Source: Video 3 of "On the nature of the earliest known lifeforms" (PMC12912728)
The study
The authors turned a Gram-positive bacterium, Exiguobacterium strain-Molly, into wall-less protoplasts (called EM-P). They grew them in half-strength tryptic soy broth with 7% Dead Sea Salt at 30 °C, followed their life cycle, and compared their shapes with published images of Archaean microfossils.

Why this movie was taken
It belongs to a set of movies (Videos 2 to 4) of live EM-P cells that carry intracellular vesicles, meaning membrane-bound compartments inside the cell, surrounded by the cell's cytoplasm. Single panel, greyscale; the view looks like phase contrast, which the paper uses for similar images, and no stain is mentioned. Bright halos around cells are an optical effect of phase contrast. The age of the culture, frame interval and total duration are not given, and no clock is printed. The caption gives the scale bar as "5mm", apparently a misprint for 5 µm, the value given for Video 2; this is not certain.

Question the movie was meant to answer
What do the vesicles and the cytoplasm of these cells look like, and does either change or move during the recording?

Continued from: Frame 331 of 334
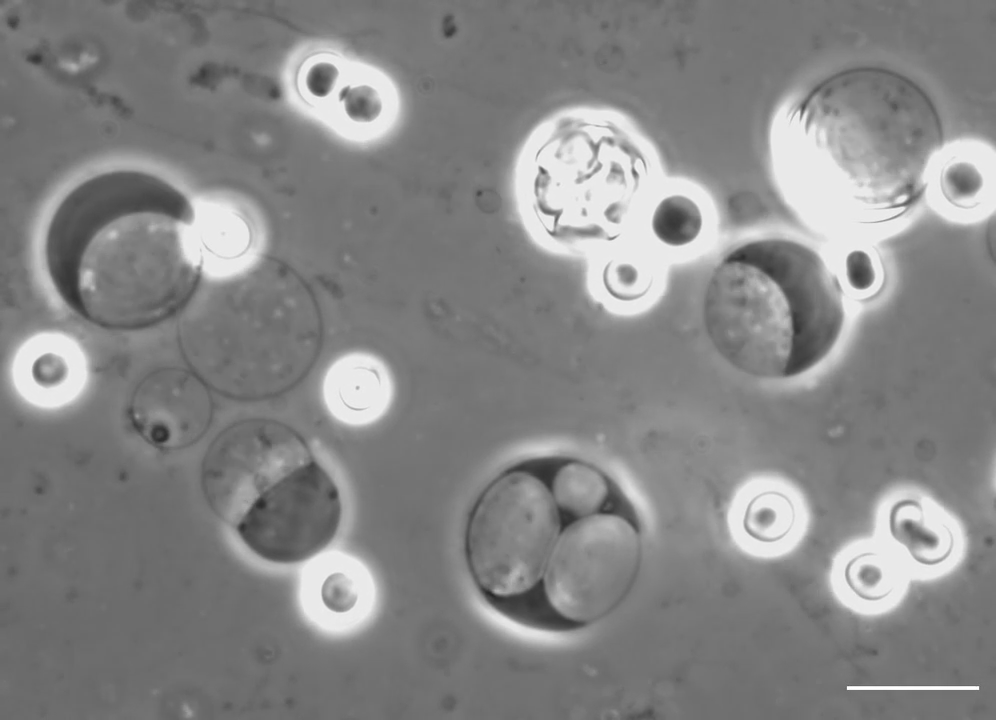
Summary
These wall-less bacteria hold two contrasting compartments: dense cytoplasm, probably crowded with protein and ribosomes, and vesicles whose contents look far more dilute. Closed membranes keep them apart. No clock is printed, so times are frame numbers; the file repeats each image four or five times, so the 334 frames hold only about 78 distinct images. At frame 1 the vesicles were already formed: single large ones pressed cytoplasm into crescents or filled half a cell, and three were packed inside another.

By frame 5, the next distinct image, the vesicle granules had rearranged, and they kept doing so through frame 331 without shared direction. Thermal motion in thin fluid is the simplest explanation, although self-propulsion of some granules is not excluded. In the half-filled cell, grains formed an elongated group at frame 151, scattered by frame 177 and regrouped later. Around frame 121 the smaller pale sphere's granule swung far out of focus and returned. Spots and texture in the cytoplasm stayed put, and the cells' architecture held: no vesicle visibly formed, fused, opened or changed size.

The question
The movie answers this partly. The vesicles are rounded or oval compartments, most with pale, granular interiors; the cytoplasm is darker and more uniform, squeezed into crescents, a half-cell or the gaps between vesicles (frame 1). Vesicle contents move: their texture is largely redrawn from one distinct image to the next in the most active vesicles. The cytoplasm neither streams nor redistributes: its texture is nearly the same throughout, its spots move at least thirty times less (in mean squared step) than the smaller pale sphere's granule, and the cytoplasm of the half-filled cell keeps its area to within about 1%. The cytoplasmic boundaries of the crescents also hold.

Earlier work on protoplasts of this kind reports daughter cells budding into vesicles as the cytoplasm is depleted (PMC10963365). This recording shows neither: the number of distinct granules in the large pale sphere fluctuates without a lasting rise, and no cytoplasm is visibly lost. It may simply be too short. It does not show how vesicles form, what the granules are, or whether any are alive, and without a frame interval neither diffusion rates nor the duration of this stability can be given.

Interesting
1. Vesicles differ within one cell. In the three-vesicle cell, one oval teems with moving granules, the other has fewer, and the small round vesicle shows none. Both ovals stay non-spherical, which could mean spare membrane and little pressure difference. The contrast is clear; its cause is not. If daughter cells bud into each vesicle separately, loads could differ with vesicle age; membrane and DNA dyes followed over hours would test this.

2. Some material stays fixed beside mobile granules: a bright clump and a separate spot at one crescent's cytoplasmic boundary, and a bright pair near the rim of the large pale sphere, all in place from frame 1 to 331. They may be attached membrane buds or fragments, though the pair could lie against the outside of the sphere. I am sure of the restraint, not its cause. Three-dimensional membrane imaging or electron tomography would show any connection.

3. The smaller pale sphere's dark granule, about 0.6 µm across if the scale bar is 5 µm, wanders only about 0.5 µm along or toward one part of the rim and repeatedly turns back. Hindered diffusion or loose attachment fits; it might be a small cell. A smaller speck in the medium also stays within about 1 µm, so local trapping is not peculiar to the sphere. Timed three-dimensional tracking and DNA staining would help.

4. The cytoplasm is strikingly still. Crowding or attachment could explain this, but so could low metabolic activity: in some E. coli spheroplasts, thought to be metabolically inactive, fluorescent protein barely spread through the cytoplasm (PMC5680342). This is a guess here; tracking cytoplasmic particles with and without an energy source would test it.

